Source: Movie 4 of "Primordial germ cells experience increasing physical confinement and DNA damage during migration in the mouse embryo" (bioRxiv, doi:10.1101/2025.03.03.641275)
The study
The authors use live and fixed imaging of mouse embryos and explants from E7.5 to E9.5 to ask how PGCs, the precursors of sperm and eggs, move through different tissues, and how the surrounding matrix and tissue affect them.

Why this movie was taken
At about E9.5, PGCs leave the hindgut endoderm for the surrounding mesentery and must cross the endoderm's basement membrane. This is a live, cultured E9.5 hindgut explant, with no drug treatment mentioned. Oct4-eGFP marks PGCs; Lamc1-tdTomato is a laminin gamma-1 fusion reporting laminin, a basement membrane component. Left panel: merge (laminin green, PGCs magenta); middle: LamC1-tdTom alone, grey; right: Oct4-eGFP alone, grey. Spinning disk confocal, denoised. The printed clock (hh:mm) runs from 00:00 to 01:55 over 24 frames, so about 5 min apart. A scale bar is drawn, but its length is not stated for the movie.

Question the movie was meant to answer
How do the shape and position of a PGC in the hindgut endoderm behave over time, relative to the laminin and the neighbouring mesentery?

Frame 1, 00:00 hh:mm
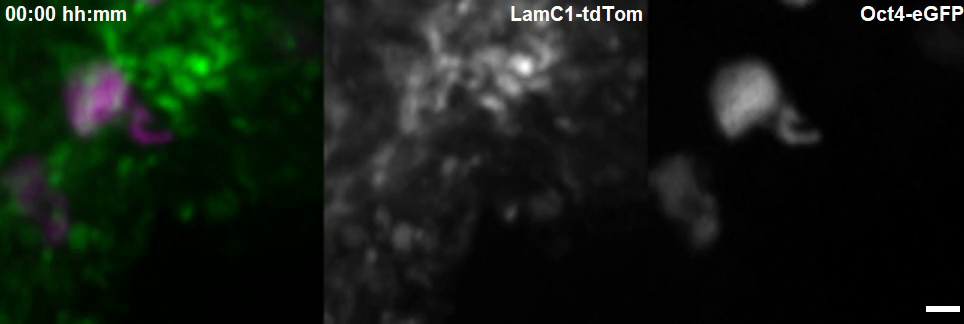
The hindgut at this stage is an epithelial tube of endoderm wrapped in a laminin-containing basement membrane, with the looser mesentery outside. PGCs lie among the endoderm cells and, as known from other work, leave around E9.5 on their way to the gonadal ridges. Laminin trimers containing gamma-1 polymerise into a sheet that cells grip through receptors such as integrins, so it can serve as both foothold and barrier. A PGC might squeeze through existing gaps, push or digest its way across, or leave where the tissue itself has remodelled the sheet. Following cytoplasmic Oct4-eGFP against LamC1-tdTomato should help tell these apart.

At the start, one strongly Oct4-eGFP-positive PGC sits compact but not round, tapering to a blunt corner, against a laminin-rich patch. Beside it lies a thin, hooked GFP-positive process, probably its own protrusion, though a detached fragment or part of another PGC is possible because the connection is faint at best. A second, dimmer PGC nearby is elongated and lobed, perhaps deeper in the tissue. Laminin forms a patchy mesh with puncta rather than one clean line, which could mean a discontinuous membrane or a sheet cut obliquely; a single frame cannot show which side the PGC occupies.

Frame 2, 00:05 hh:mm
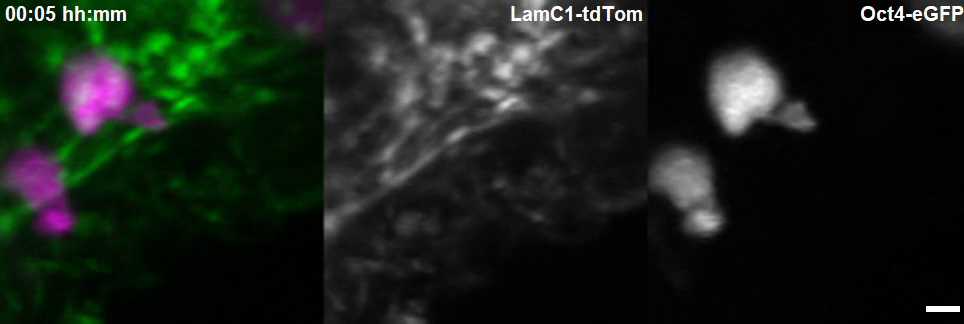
The second PGC now looks as if it straddles the basement membrane. Its rounded body lies on one side of a laminin line and a small, bright bulb on the other, joined by a narrow neck close to where the line passes. A soft cell squeezing through a tight opening would take this shape, though a bleb or a cell lying over the sheet could look similar. No obvious gap in the laminin is resolved at the neck.

The brighter PGC keeps its compact body and blunt corner, while its hooked process now appears as a wedge joined to the body by a thin stalk and reaching the laminin line. This favours a protrusion of that cell over a detached fragment, perhaps one probing or gripping the matrix.

Laminin now forms long, nearly parallel strands, so the earlier patchiness did not establish a broken sheet. Both markers sharpened together, suggesting a focal shift, so some apparent reshaping may not be movement. Which side is mesentery remains uncertain.

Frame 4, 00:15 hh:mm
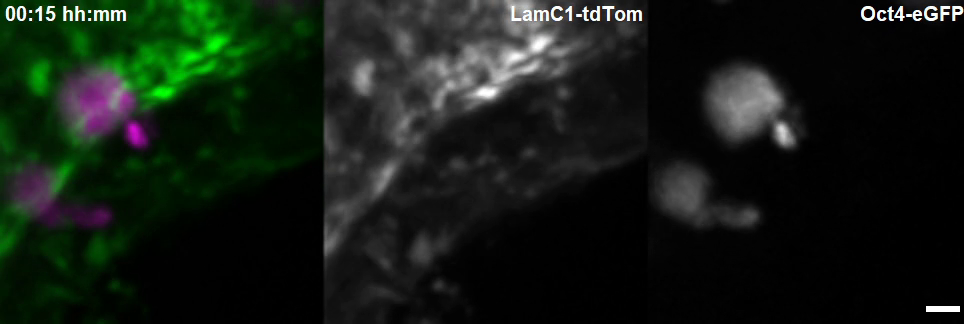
Both PGCs are now extending small lobes past the main laminin line into the same laminin-poor tissue, while their bodies stay largely in place. In the brighter PGC a bead appears at the laminin-facing edge by 00:10 as the earlier wedge thins, and by 00:15 a bright bulb lies just beyond the line, close against a rounder body. A dim remnant of the wedge stays beside the bulb, against the laminin-rich strands, so the cell may keep an older foothold there while it sends out something new. The bulb is probably a new protrusion, although its join to the body is barely resolved.

The second PGC's bulb first stays rounded, then lengthens into a lobed finger between 00:10 and 00:15. Pressure-driven blebbing or actin-driven extension could do this, letting soft cytoplasm pass a narrow opening before the bulky nucleus, but neither nucleus nor actin is labelled.

Laminin looks weaker beside the brighter PGC's bulb, perhaps a gap, though the whole mesh changes too, so a focal shift could explain it.

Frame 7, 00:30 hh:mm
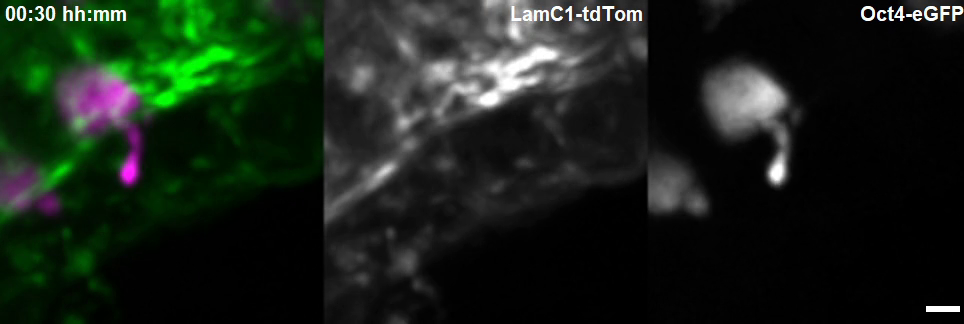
The brighter PGC is repeatedly probing the laminin-poor tissue while its body stays behind. Its bulb gives way to a short bent lobe by 00:20 and a stubby bead at 00:25. Within the next five minutes the cell sends out a curved stalk with a swollen tip, over half a body width long. The stalk now visibly joins the body, strengthening the earlier reading of the bulb as a protrusion.

The stalk stays thin well beyond the laminin line, so a tight opening there cannot alone explain its shape. It is also unlike a simple round bleb; actin-driven extension, or a bleb drawn out behind an adhering tip, are possible.

The second PGC does the reverse: its finger rounds into a bulb on a neck by 00:20, then shortens toward the body, probably a retraction, although focus may contribute. Crossing the line therefore does not commit a PGC to exit. Laminin strands persist nearby, with no clear widening gap, so local digestion is not evident.

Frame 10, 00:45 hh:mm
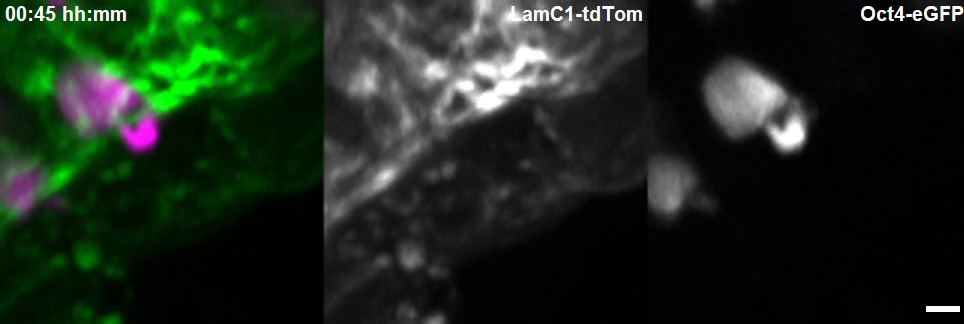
The brighter PGC keeps its body behind the laminin line while the protrusion beyond it searches and folds back. By 00:35 the bulb-tipped stalk is a longer, kinked finger pointing a different way, without its swollen tip; five minutes later it is a hairpin whose second limb reaches back toward the laminin-rich strands, and by 00:45 it is a compact, bright cup against the line. If this is one process, its tip was not firmly held, which weakens my idea of a bleb drawn out behind an adhering tip; replacement between frames is possible.

Actin-driven bending and retraction could produce this, with cytoplasm gathering into the shortened lobe. Alternatively, the second limb is a separate protrusion from the faint GFP-positive corner. A thin laminin strand appears between cup and body, so the PGC may be hooking around matrix, though overlap in depth could mimic that.

The second PGC sends out only a thin, brief process at 00:40. Main laminin strands persist, with no clear breach.

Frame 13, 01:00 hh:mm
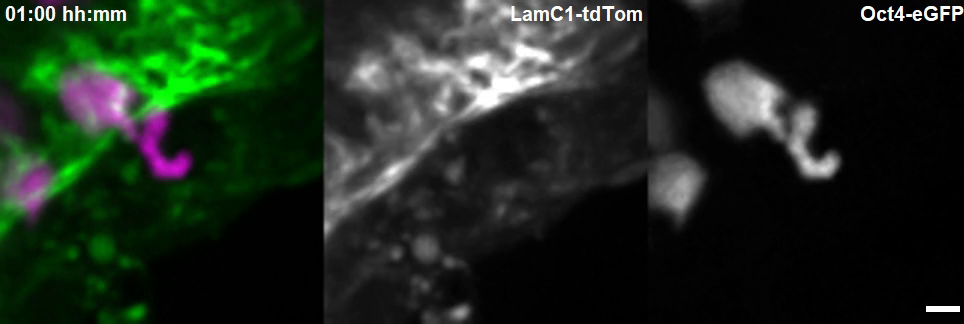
The brighter PGC re-extends the lobe it had gathered up beyond the laminin line, so the compact cup was a pause between probes and not a withdrawal. The cup broadens into a wedge by 00:50, straightens into a rod five minutes later, and by 01:00 reaches outward with a curled tip. A thin stalk to the body, faint at 00:55 and thicker at 01:00, meets this rod partway along, leaving one arm against the laminin-rich strands and the other in laminin-poor tissue. This favours one crossing point with a branched protrusion beyond it over my simple folding hairpin.

The arm along the laminin might provide grip while the other explores, though adhesion is not labelled. The body now tapers into the stalk, possibly as cytoplasm or cortical tension is drawn toward it, but its bulk has not crossed. Laminin is thin at the crossing without a resolved widening hole, which fits passage through a small opening.

The second PGC loses its thin process, then forms only a short point.

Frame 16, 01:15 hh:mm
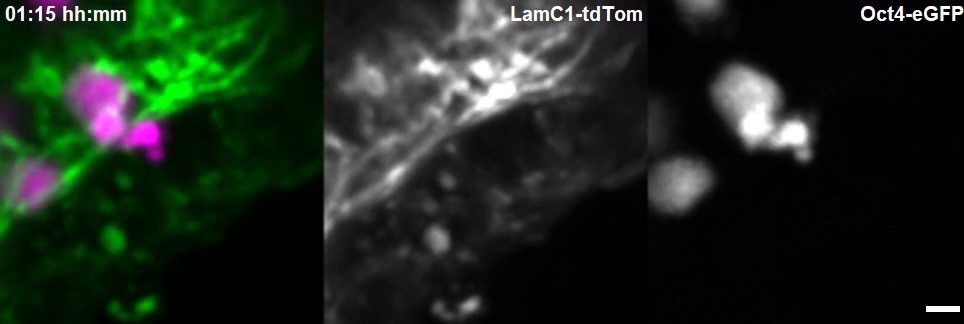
The brighter PGC pulls in its branched protrusion and gathers its contents at the crossing point, while its bulk stays behind the laminin line. By 01:05 both arms are replaced by a dense oval lobe with a small distal bead, as the body pushes a blunt stub toward it. The body itself narrows, going from nearly round to about 1.5 times as long as wide, so the whole cell is now polarised. The link is unresolved at 01:10, but at 01:15 a short neck again joins lobe to body, so lasting detachment is unlikely. A faint GFP-positive haze remains where the laminin-side arm lay, so part of that foothold may persist, probably slightly out of focus.

A bright Oct4-eGFP patch now fills the body's laminin-facing end, opposite the bright lobe, giving an hourglass shape. Cortical contraction may be driving cytoplasm forward, or retracted protrusion may be re-entering the body; a thicker region or better focus would also look brighter. The nucleus, possibly in the dimmer rear, is unlabelled.

Laminin strands flank the neck without a widening breach. The second PGC loses its point and rounds up by 01:10, again without leaving.

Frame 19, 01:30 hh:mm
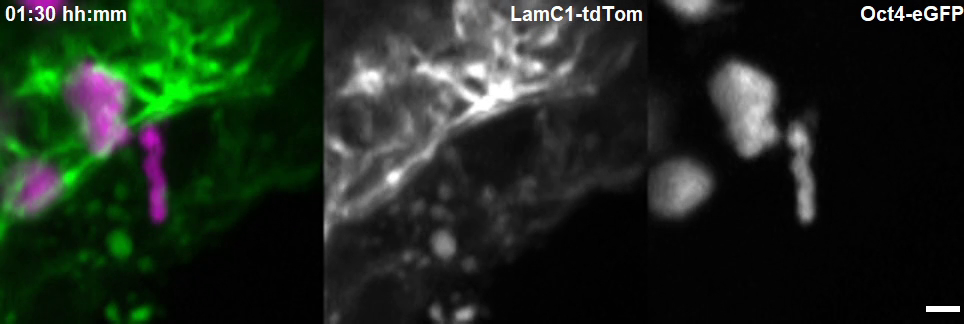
The brighter PGC turns the lobe stored beyond the laminin line into its longest probe yet, but its body still does not follow. By 01:20 the distal bead has lengthened into a short rod, and the dense lobe has shrunk to a round knot joined to the body by a narrow neck. Five minutes later the knot is gone and a sharply kinked finger, longer than the body, runs into the laminin-poor tissue; by 01:30 it is straighter and about body length. The lobe probably supplied membrane and cytoplasm for this outgrowth. The finger's even width suits actin-supported extension better than a simple bleb, and other live imaging finds mouse PGC protrusions rich in an actin reporter (PMC12409985). Its swing suggests the tip is not firmly held.

The link to the body thins to a thread about a quarter as bright as the body. That is still brighter than the blur around the cell, so the finger is probably still attached, although severing cannot be excluded. The body stays elongated, and its bright patch dims, brightens and dims again, which weakens my suggestion of sustained forward flow. Laminin strands persist without a widening gap, and the second PGC remains rounded.

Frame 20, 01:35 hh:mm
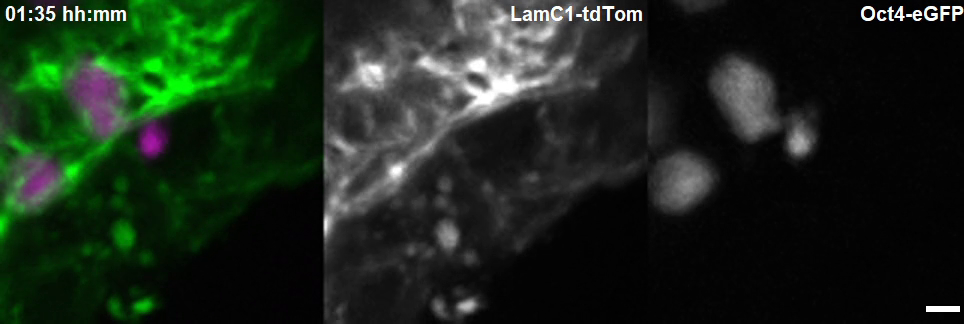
The brighter PGC no longer shows its longest probe five minutes later, and the body has not followed it across. What remains in view is a short oval bead just beyond the laminin line, at the finger's former base. The body's corner points at the bead across a faint GFP bridge, roughly a third as bright as the body, so the two are probably still connected.

Actin disassembly or myosin-driven retraction could collapse a finger this fast. Relative to the body, the bead with its bridge and haze still holds nearly nine-tenths of the in-plane GFP seen in the finger, so its contents may have gathered at the base with little return to the body. The haze beside it was already present while the finger was out, so it need not be a newly tilted piece. However, the probing PGC dims by about 40% and the second PGC by about 20% while laminin stays bright, so these cells may be starting to leave the imaged plane, and the finger's outer part could have tilted out of view.

The body becomes smoother and more evenly lit, stays elongated, and shifts only with the surrounding tissue. Laminin strands persist without a widening gap, and the second PGC stays round.

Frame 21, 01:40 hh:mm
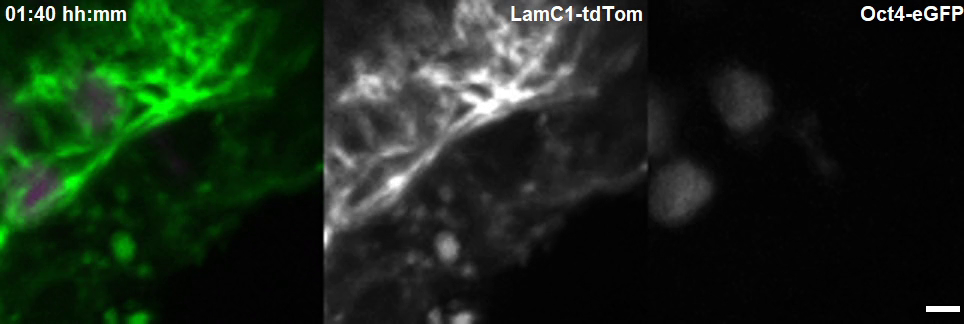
The brighter PGC still has a process beyond the laminin line while its body stays behind. The compact bead of 01:35 is gone, and a faint, thin streak of roughly body length now points away from the cell into the laminin-poor tissue. The stored cytoplasm may have spread along a new protrusion. Alternatively, the finger never fully collapsed but tilted out of the plane and has now come partly back into it; the movie cannot separate these.

The body has lost its laminin-facing corner and looks rounder, as if tension toward the crossing point has relaxed, although a cell leaving the imaged plane would also show a smaller, rounder outline. No link to the streak stands out from the blur around the body. Severing is therefore possible, but the probing PGC has lost over half its remaining brightness and the second PGC about 40%, so a thin neck could simply fall below detection. A third GFP-positive cell at the edge of view barely changes, so the dimming is not a general loss of reporter or illumination and more likely reflects the depth of each cell.

Laminin strands remain bright and nearly continuous past the body, without an obvious breach. The second PGC stays rounded on its own side.

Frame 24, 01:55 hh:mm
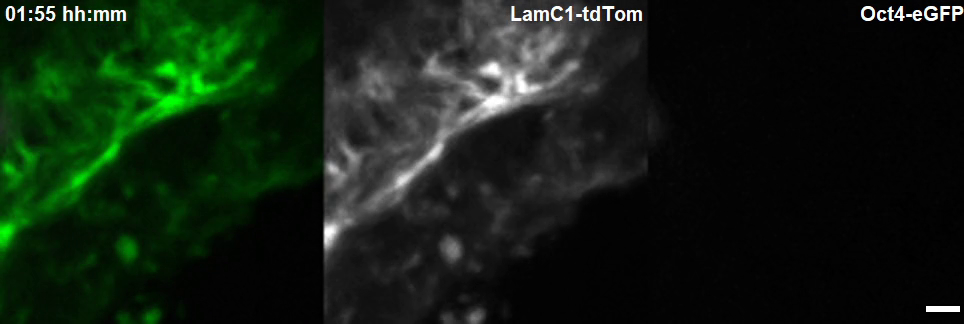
The PGCs have probably left the imaged plane, so the movie ends without showing whether any body crosses the basement membrane. By 01:45 the probing PGC is a faint blur and its process is undetectable, while the second PGC fades less. At 01:50 both are almost gone, leaving mainly a third GFP-positive cell at the edge, itself dimmer by 01:55. That third cell keeps most of its brightness until 01:50, after the other two have lost over 95% of theirs, so uniform bleaching or failing illumination does not explain the loss. GFP is generally too stable to vanish this fast from Oct4 shut-off, and simultaneous lysis is unlikely.

Laminin remains as a tight, nearly continuous line, and its meshwork stays sharp and recognisable. A large refocus of the whole field is therefore unlikely; the PGCs may have moved or tilted in depth, or the plane may have shifted only slightly relative to a matrix that looks similar across depths. Diffuse signal in the space that held the probing PGC fits this but does not settle it. The intact line cannot show that the crossing point resealed. Over the period when the cells were visible, repeated protrusion across laminin did not produce whole-body exit; whether the last process was severed or retracted stays open.

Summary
Laminin-containing basement membrane separates the hindgut endoderm from the mesentery, and a PGC leaving the gut must pass its soft cytoplasm, and eventually its nucleus, across it. Here PGCs repeatedly protruded across a laminin line, but no body was seen to follow. The brighter PGC had some process outside its compact body in every frame from 00:00 to 01:40, so the protrusion is long-lived even though its shape changes every five minutes. The early hooked process gave way to a stalked bulb by 00:30, a hairpin and then a cup by 00:45, and a branched rod by 01:00. A stored lobe at 01:15 became the longest finger, about body length, around 01:25–01:30, and only a bead was clear at 01:35. A faint streak at 01:40 left re-extension, tilt and severing unresolved. The body was nearly round until about 00:45 and roughly 1.5 times as long as wide from 01:05 to 01:35. A dimmer PGC also crossed the line early with a bulb and finger, then mostly withdrew and was rounded from 01:10. Actin-driven extension probably contributes, since mouse PGC protrusions are actin-rich in other live imaging (PMC12409985), but neither actin nor contractility is labelled here. From 01:35 the PGCs faded, probably out of the imaged plane, while laminin remained a nearly continuous line.

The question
Partly answered. The PGC's shape is highly dynamic while its position barely changes: the body's centre wanders by less than a quarter of a cell diameter, on the laminin-rich side, as protrusions extend, bend and shorten in the laminin-poor tissue (00:30, 01:00, 01:35). The movie's published caption places this PGC in the endoderm and its long-lived protrusion in the mesentery, so the cell is reaching out without exiting. The frames do not independently establish tissue identity. LamC1 strands overlie the PGC body but not its finger; PGCs are reported to make their own laminin (PMC12409985), and matrix above or below the cell is another explanation. No widening breach appears, but small gaps, or overlap in depth, cannot be excluded. In other work the protrusion widens before the body exits (PMC12409985); no such lasting widening was seen here. The 00:00 frame is blurred and the PGC signal is fading from 01:35, so the eventual outcome is unknown.

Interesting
1. The brighter PGC reused roughly one crossing site despite changing protrusions, and faint GFP often remained beside the laminin strands there. A pre-existing pore or a local adhesion could fix it. Moderate confidence. Fast volumetric imaging with an integrin reporter, or laser-made laminin gaps, could test this.

2. Much cytoplasm crossed without the bulk of the cell: around 01:00 over a third of the cell's visible GFP lay outside the compact body. The nucleus may limit passage; in other work PGC nuclei trail behind the protrusion and deform (PMC12409985). Low confidence, because weak grip or missing guidance cues would look similar. A nuclear label with membrane and actin reporters, combined with altered nuclear stiffness or graded laminin openings, could distinguish these.

3. Round LamC1-tdTomato bodies occur in the laminin-poor tissue, clearly at 01:00 and 01:35. The largest is about 0.3 of a PGC diameter, so small for a whole cell; internalised matrix, a secretory store inside a laminin-producing cell, or debris from dying cells are possible, and the persistent fluorescence of tdTomato need not mean assembled laminin. Their presence is fairly certain, their identity very uncertain. Antibody staining for extracellular laminin, with membrane, lysosome and cell-death markers, would test this.

